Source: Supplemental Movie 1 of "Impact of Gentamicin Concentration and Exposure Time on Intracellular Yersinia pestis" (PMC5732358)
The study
The authors infect mouse macrophages in culture with Yersinia pestis, the plague bacterium, and test how the dose and duration of gentamicin, an antibiotic used to suppress bacteria outside the cells, affect measurements of bacteria inside them.

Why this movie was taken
It is the reference condition, with no gentamicin. Primary mouse peritoneal macrophages were infected at 3 bacteria per macrophage with strain YPA165 (CO92, pgm-negative, carrying the pCD1 plasmid that encodes the Ysc type 3 secretion system). The bacteria express mCherry (red); the macrophages are unlabelled and seen in the greyscale image. Extracellular bacteria were washed off before imaging (the text says about 20 min after infection, the caption 1 h). Live confocal microscopy, 40x oil objective, 37°C, 5% CO2; one field, one panel, about 287 µm wide. One frame every 20 min for 24 h; imaging began 1 h after infection, and the printed clock runs from 00:00:00 to 24:00:00. Scale bar 10 µm.

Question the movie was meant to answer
Without antibiotic, where are the bacteria over 24 h, does their amount change, and what becomes of the macrophages?

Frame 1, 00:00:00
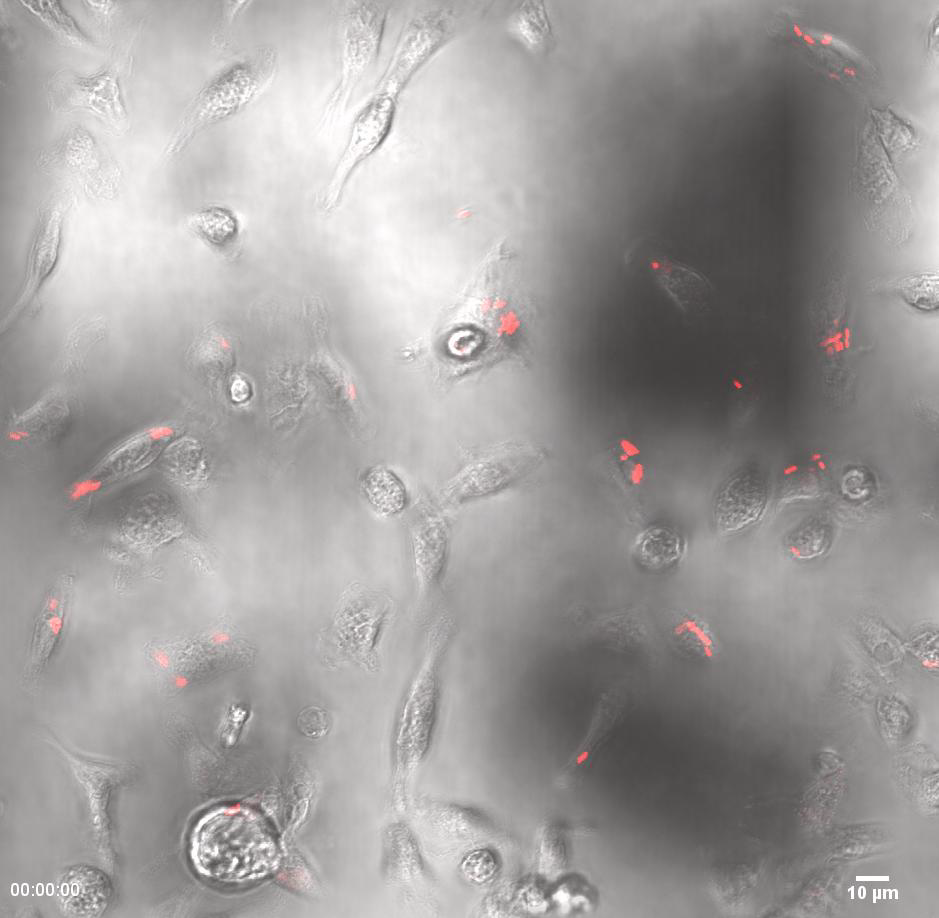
Primary peritoneal macrophages are meeting *Yersinia pestis* about an hour after infection. A macrophage normally engulfs a bacterium into a phagosome, then acidifies it and fuses it with lysosomes to kill the contents. In other work, *Y. pestis* can survive in a modified vacuole. At 37°C it also builds the Ysc type 3 secretion system, which injects Yop proteins that can block further uptake, dampen host signalling and promote macrophage death. Gentamicin crosses host membranes poorly and so is used to kill bacteria outside cells. Without it, this movie tests what intracellular and any remaining extracellular bacteria do when unchecked.

Most macrophages still look viable: many are spread or spindle-shaped with granular cytoplasm and long processes, though some are already rounded. The infection is uneven, as expected at three bacteria per cell. Many macrophages have no mCherry signal, while others carry single short rods or compact clusters, often beside the nucleus or toward the cell ends. The clusters may reflect several uptake events or early division. Most bacteria coincide with a macrophage, which fits uptake, but this view cannot separate engulfed from surface-bound rods. A few lie where no host is clear, partly because uneven transmitted light hides faint cells, so some may be extracellular.

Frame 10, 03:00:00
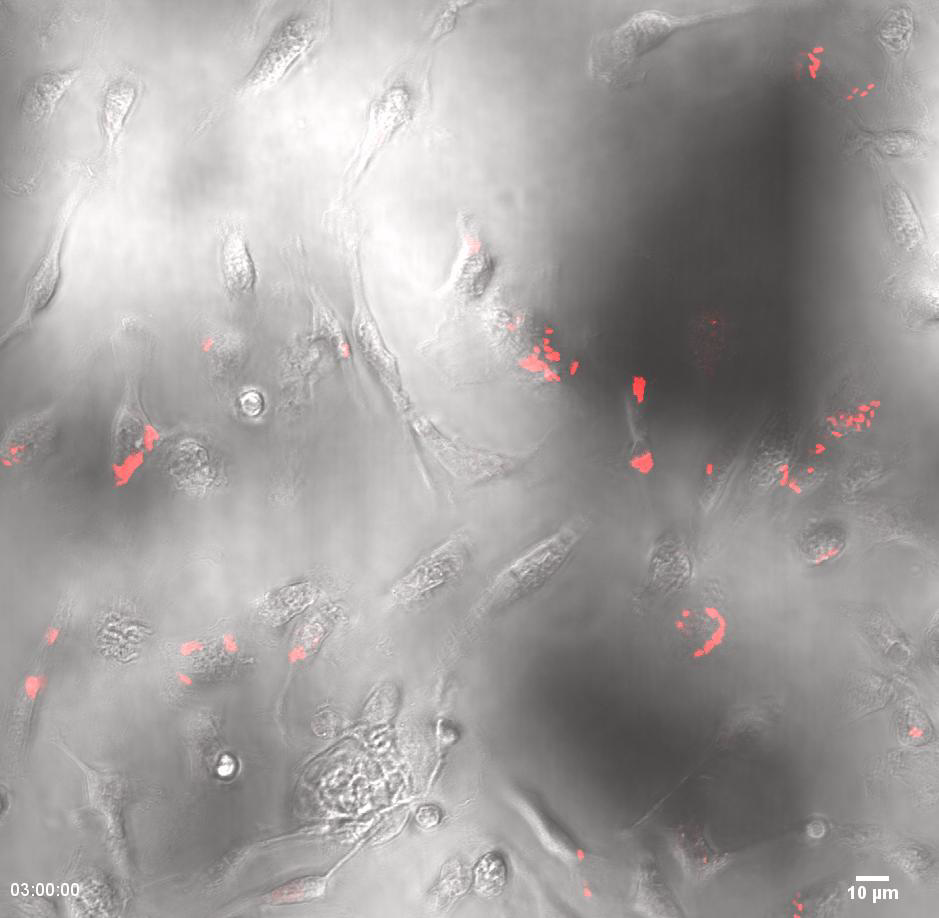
The macrophages are still alive and crawling three hours on, and they carry their bacteria with them. One infected cell pulls out from beside the large round cell at about 01:40 and moves off with its mCherry cluster at its rear and a long process trailing. This joint movement supports uptake or very firm attachment rather than free-floating bacteria. Several initially rounded cells have since flattened or elongated, so their rounding was not an early sign of death. The large round cell also flattens, from about 02:40, with neighbours pressed against it.

Bacterial load rises modestly inside some hosts: a compact group becomes a scatter of many rods, and a short row becomes a crescent around its host cell. Total mCherry rises by about 70%, less than one doubling on average, which fits slow division inside vacuoles, though rods spreading apart, further uptake or focus could contribute. Other hosts barely change, and one cell shows only faint speckled signal where a bright rod had been, perhaps from killing or loss of focus. No extracellular bloom is visible yet.

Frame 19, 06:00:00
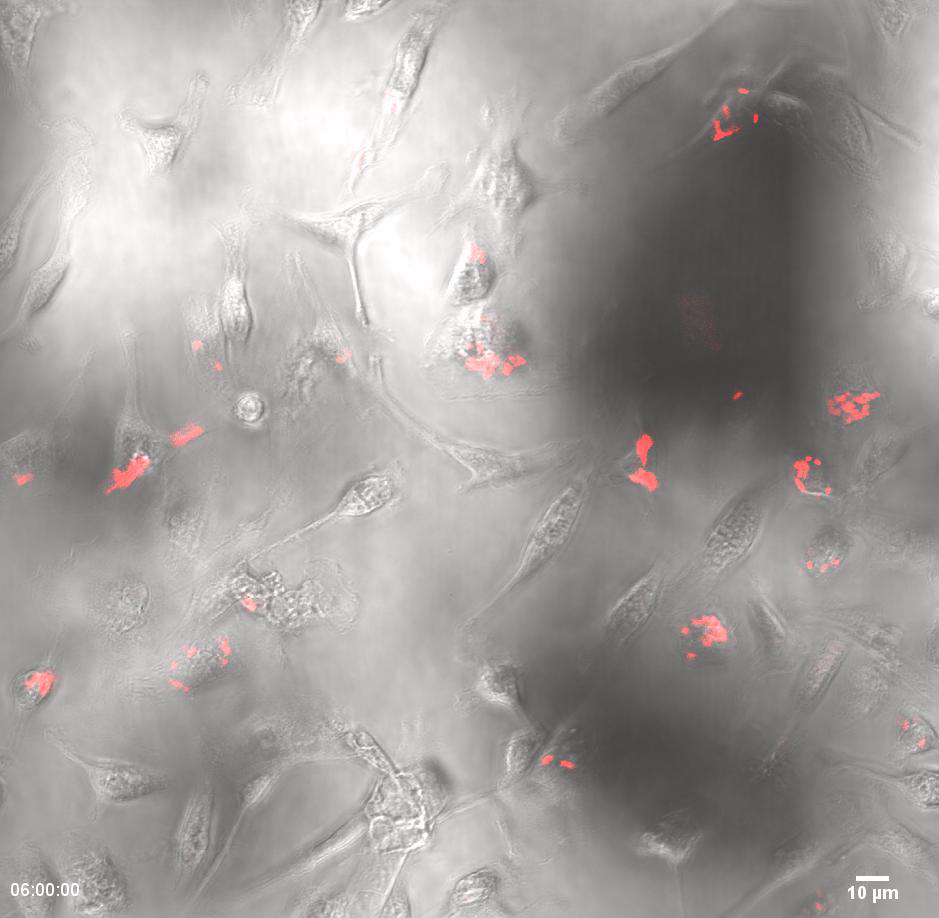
The infection stays confined to host cells, and most macrophages are still alive and moving at six hours. The infected cell beside the multi-clustered host rounds into a lumpy, possibly blebbing body at about 05:00, and a neighbour does so at 05:20. By 06:00 they have loosened and flattened, one with a broad lamella, so this rounding was not terminal.

Bacteria are being gathered as much as multiplied. The crescent tightens into a dense clump, and scattered rods in other hosts draw together, probably as vacuoles shift inward or hosts contract. Some patches enlarge slightly, but nothing suggests unchecked doubling; slow growth balanced by killing is one possibility. Rods that earlier had no obvious host line up along a thin crawling cell from about 04:40, supporting host association.

The large round cell shrinks into a crumpled, vesicle-filled body with no clear mCherry signal. It may be dying, but nothing here links that to bacteria inside it.

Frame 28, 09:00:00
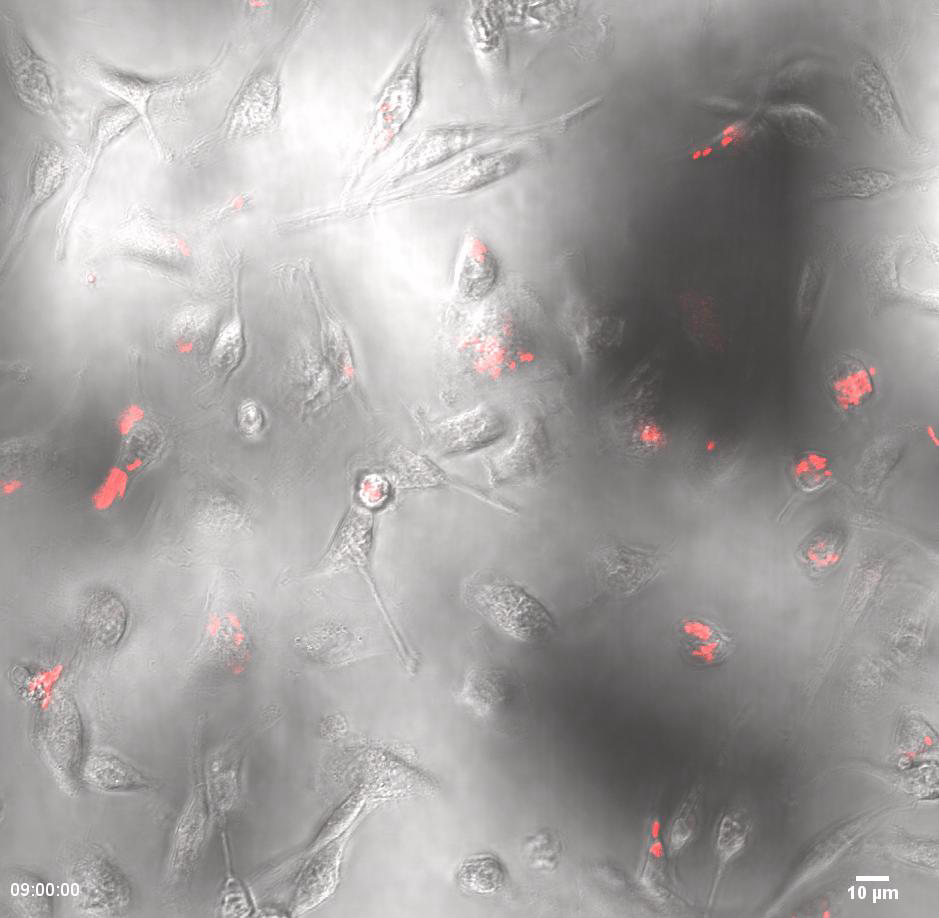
Infected and uninfected macrophages are starting to diverge. Cells without mCherry keep spreading and crawling, while several heavily loaded hosts stay compact and in place.

The recovery noted at six hours was only temporary for one infected macrophage: it rounds again at 06:40, and from 07:20 persists as a smooth refractile sphere with mCherry inside. Its partner respreads and crawls, and by 09:00 the sphere sits between two elongated cells. This suggests a dying host, perhaps through Yop action, being handled by neighbours, but it is neither lysed nor visibly engulfed.

Between 07:20 and 08:00 another host's two clumps collapse into one as its body rounds; mCherry later shrinks, through packing, loss of focus or killing. Near the left edge, a host turns vesicular beside its ragged cluster, with a neighbour pressed against it.

A few bacteria are already free and growing. Single chains about 11–13 µm long lie in open spaces at 06:20 and 07:00 and are gone 20 minutes later, fitting drift through the medium. They precede any visible host breakdown here, so unwashed bacteria or hosts outside the field are likely sources. Total mCherry is no higher at 09:00 than at 06:00, so there is no bloom.

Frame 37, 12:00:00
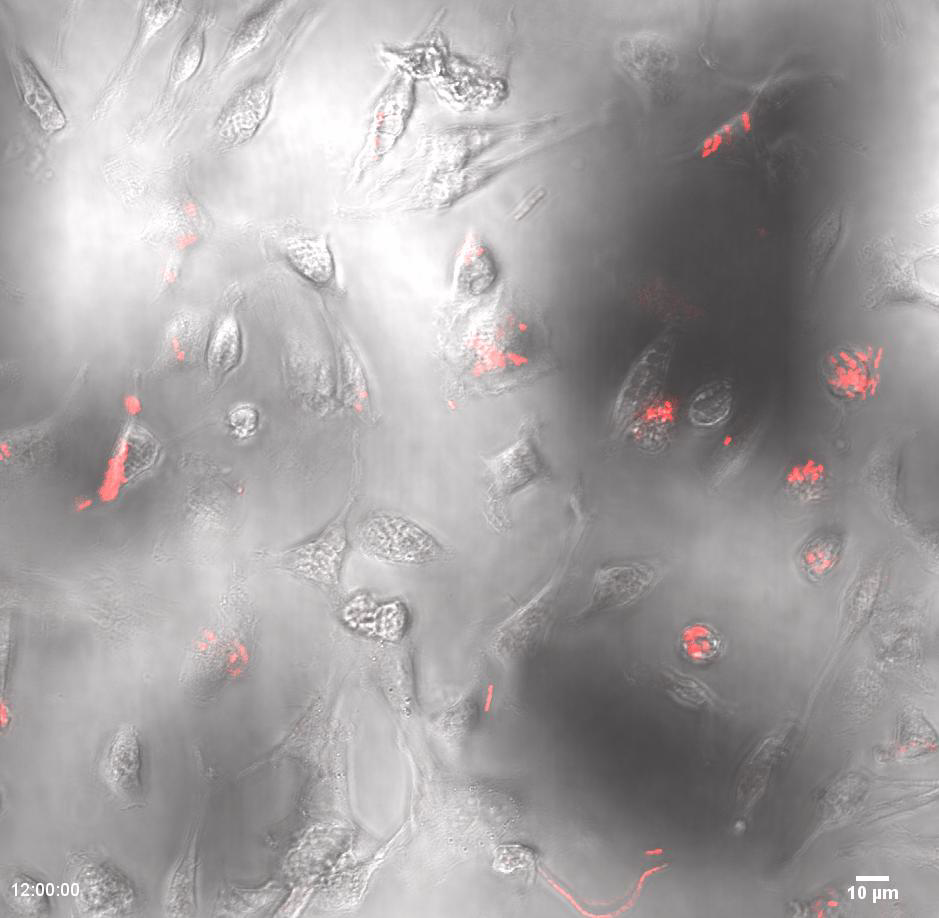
The infection now shows its first convincing signs of failing containment, while free chains become longer. By 10:00 a bacterial chain over 40 µm long lies near the bottom, with no macrophage along most of it. *Y. pestis* commonly forms chains when growing freely, so this probably reflects extracellular division. However, it was absent at 09:40 and appears already long, so it drifted in and its origin and growth rate are unknown. Some free rod-shaped bodies carry little mCherry, as at 09:40 beside the loaded central macrophage, so the marker may undercount bacteria.

The vesicular host near the left edge loses its outline, and by 10:40–11:00 its bacteria form a ragged, chain-like tuft. This fits release after host death, although a granular macrophage that stays against it could be taking some up. At right, a dense cluster loosens into separate rods from 10:40, and by 12:00 they radiate past the host margin, suggesting growth with failing containment. Another loaded host becomes a smooth sphere, but still holds its bacteria.

The earlier refractile sphere turns granular from 09:40 and still carries mCherry at 11:00. By 11:20 it sits against a second rounded macrophage, so the two look like one lobed body. Many lightly infected or signal-free macrophages remain spread and motile.

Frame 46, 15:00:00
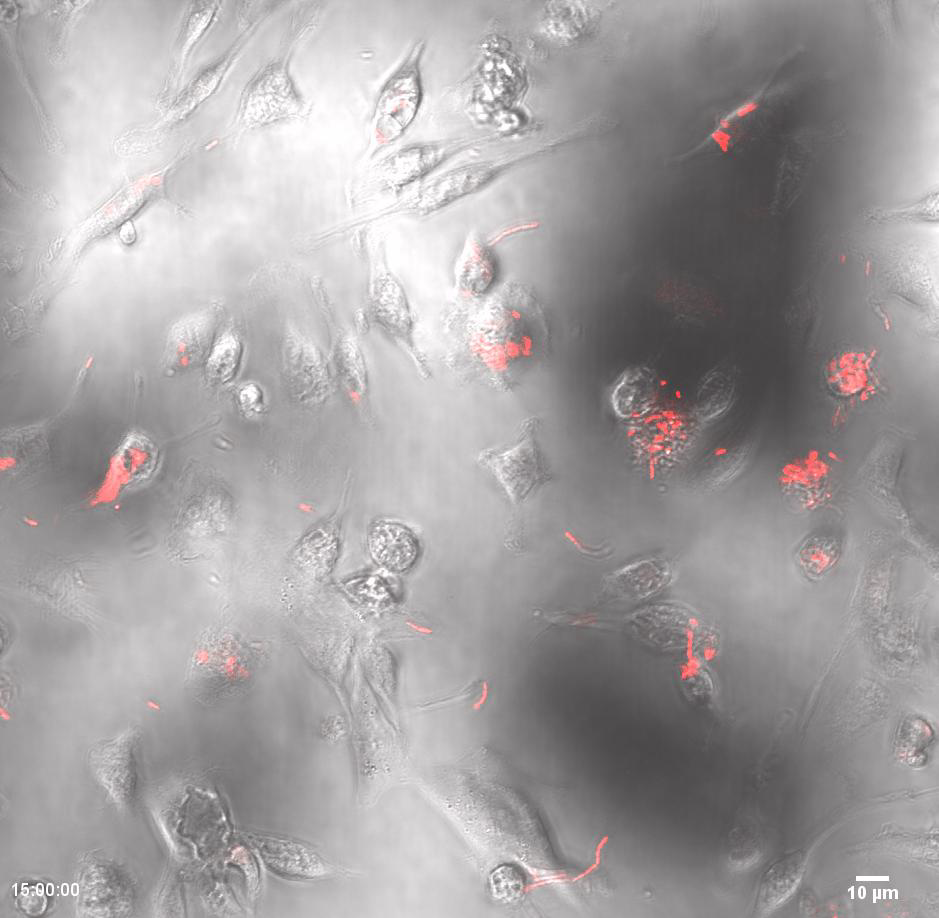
The infection now has a clear extracellular phase: *Y. pestis* is multiplying outside macrophages and spreading. At 12:00 only a few chains lay free, but by 15:00 short chains are scattered across many cell-free spaces; several appear and vanish between frames, fitting drift through medium. Beside one central macrophage, a rod lengthens from about 9 to 12 µm by 13:20, and by 13:40 two pieces of about 6.5 µm lie there, probably growth and division. One stays at a thin process tip and lengthens to about 9 µm, held but not ingested, consistent with Yop-blocked uptake. Both spans imply a doubling time near three hours.

The loaded smooth sphere loses its outline by 12:40 as neighbours press in, and its bacteria become ragged strings, fitting host death with release, uptake, or both. Another host's compact cluster spreads through its granular body and past its margin, indicating growth. Some macrophages still draw bacteria in: from 13:20 to 14:40 parts of a long bundle come to lie inside the rounded macrophage beside it, through uptake or by retraction of a loaded tail.

The lobed pair separates into two rounded cells, one with faint mCherry, so neither has disintegrated. Many uninfected macrophages remain motile.

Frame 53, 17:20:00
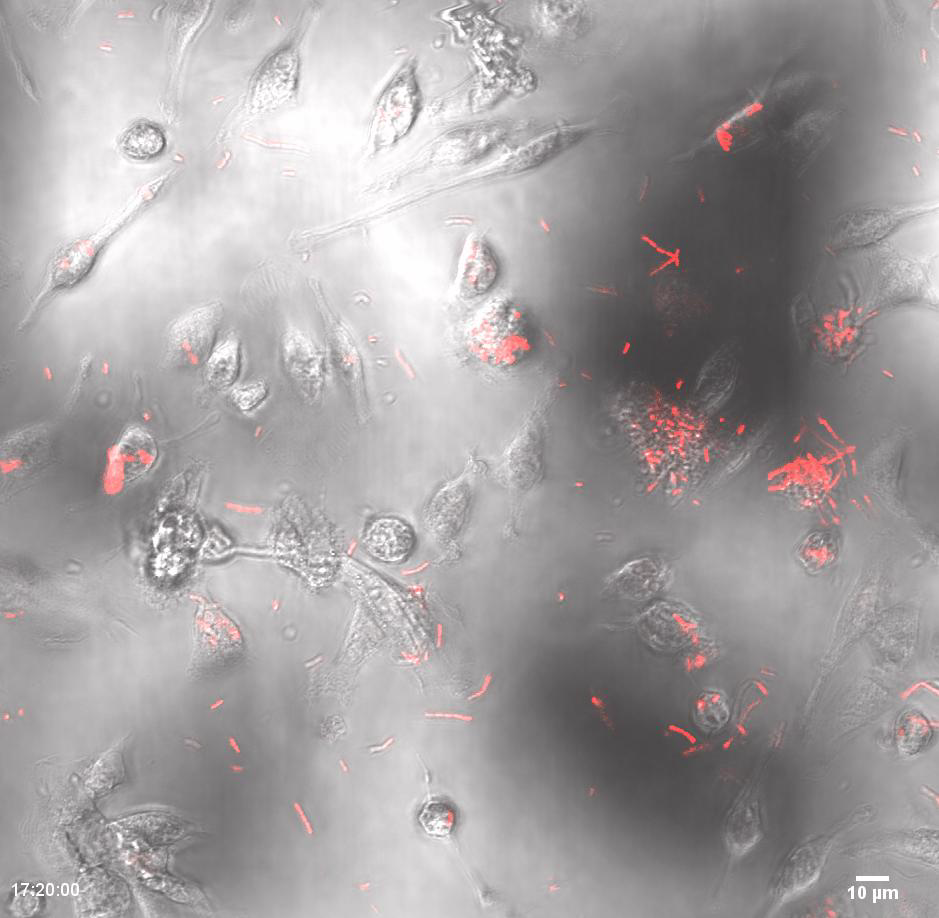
Free *Y. pestis* is now expanding quickly. Roughly two dozen free rods and chains lie between macrophages at 15:00 and still do at 16:00, but more than fifty by 16:40 and more than sixty by 17:20. Doubling within 40 minutes is far faster than the roughly three hours implied by the chain tracked beside the central macrophage, so division cannot explain it alone; shedding from failing hosts and drift into focus must add much of it.

Likely sources are visible. The dense cluster at right sprouts long chains well beyond its host, whose outline is now poor. In the granular central-right host, bacteria disperse across a wider area, and its rounded neighbour roughens from 16:40 and is indistinct by 17:20, fitting cell death.

Macrophages still catch bacteria but do not keep pace. Chains gather on the margin of a spread cell from 16:20–16:40, perhaps bound but not engulfed, while a small rounded cell shows an mCherry spot. The long bundle beside the rounded macrophage stays compact and smooth-edged, with part of it within the cell body, consistent with containment. Many macrophages remain spread and motile, so their loss lags behind bacterial growth.

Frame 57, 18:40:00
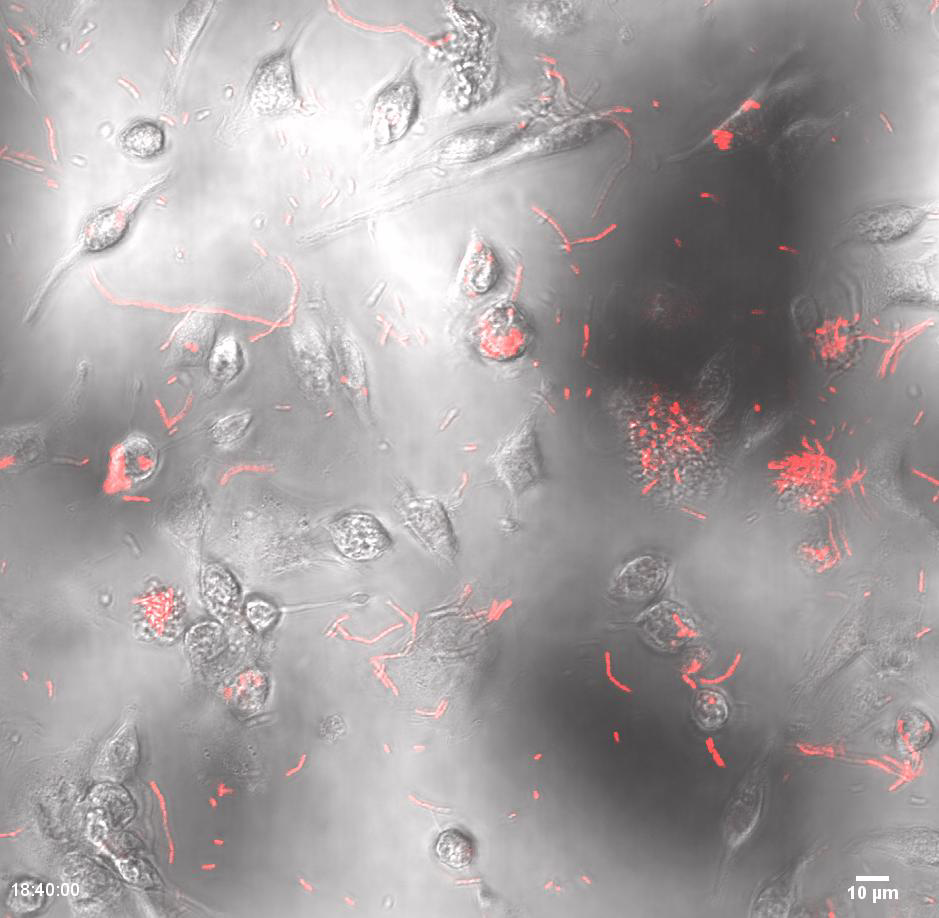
Free *Y. pestis* is now growing as long chains, as it commonly does in liquid when daughter cells stay joined after division. By 18:40 some exceed 50 µm. The longest, among the upper-left macrophages, was absent at 18:20, so it drifted or settled in rather than growing there. Some free rods show little mCherry, perhaps from weak expression or focus, so the signal may undercount them.

Chains on the spread macrophage persist and build into a zigzag along its margin from 18:00. This fits growth of bound bacteria with failed engulfment, possibly through Yop action. At right, more chains extend beyond one loaded host, and a small rounded host loses its outline as its bacteria become strings, suggesting death and escape.

A rod-packed round cell comes into view beside the refractile group by 18:00, too suddenly for growth; it probably moved into the focal plane. The loaded central host contracts from a granular body to a smooth sphere, still holding its bacteria. Many other macrophages remain intact.

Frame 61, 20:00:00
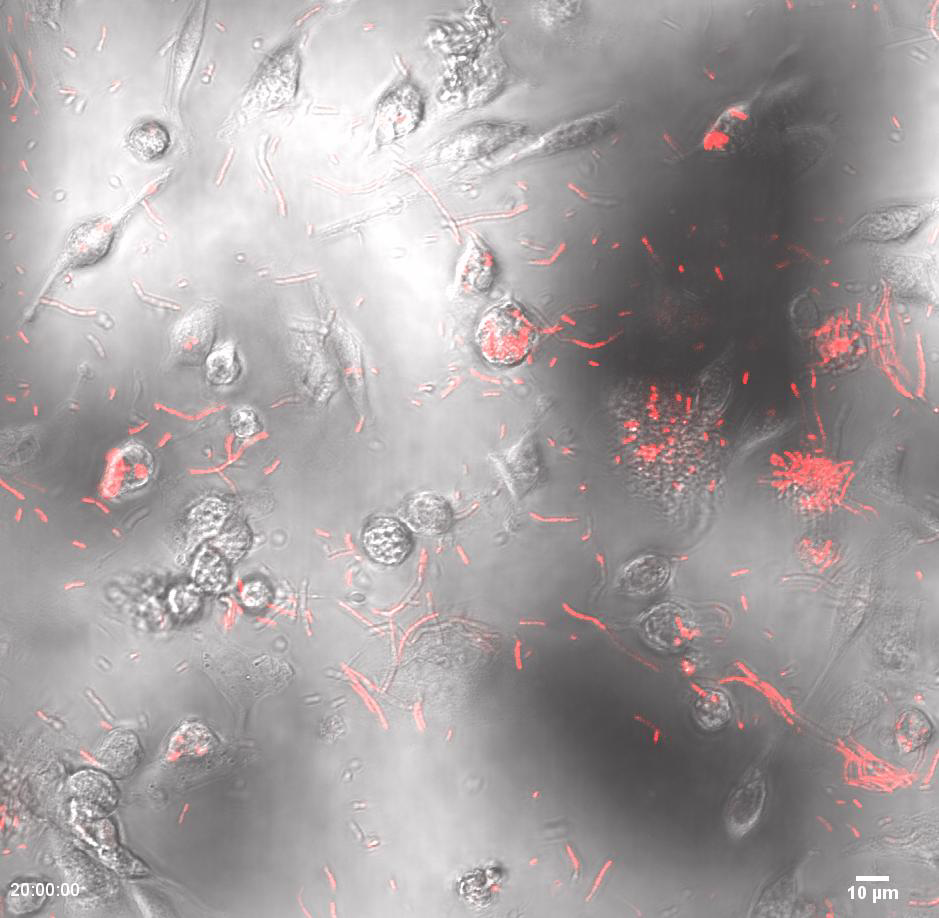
Macrophage containment is weakening as extracellular *Y. pestis* keeps growing. The chains on the spread macrophage branch into a network without being engulfed, and a tangle thickens beside the infected host at lower right. Their persistence in place favours growth over drift, whereas the long upper-left chain is gone within 20 minutes, supporting passive arrival.

Macrophages without obvious mCherry now withdraw too. Flat cells beside the refractile group contract, and two neighbours become spheres. Extracellular bacteria injecting Yops that disrupt actin could cause this, but earlier rounding was reversible. The small rounded macrophage near the bottom, which carries an mCherry spot, is smooth at 19:00, knobbly at 19:20 and a crumpled mass by 19:40–20:00. It is probably dying, and the fragmenting shape resembles apoptotic blebbing.

The rod-packed cell swells with bacteria until 19:40, then by 20:00 is a dark, blurred lump without mCherry. The blur fits lifting out of focus better than bursting, and no rods scatter from it. A second packed body enters at the left edge while the lump is still in place, so it is a separate object.

Some infected hosts still function: one crawls about 20 µm from the group, carrying its bacteria.

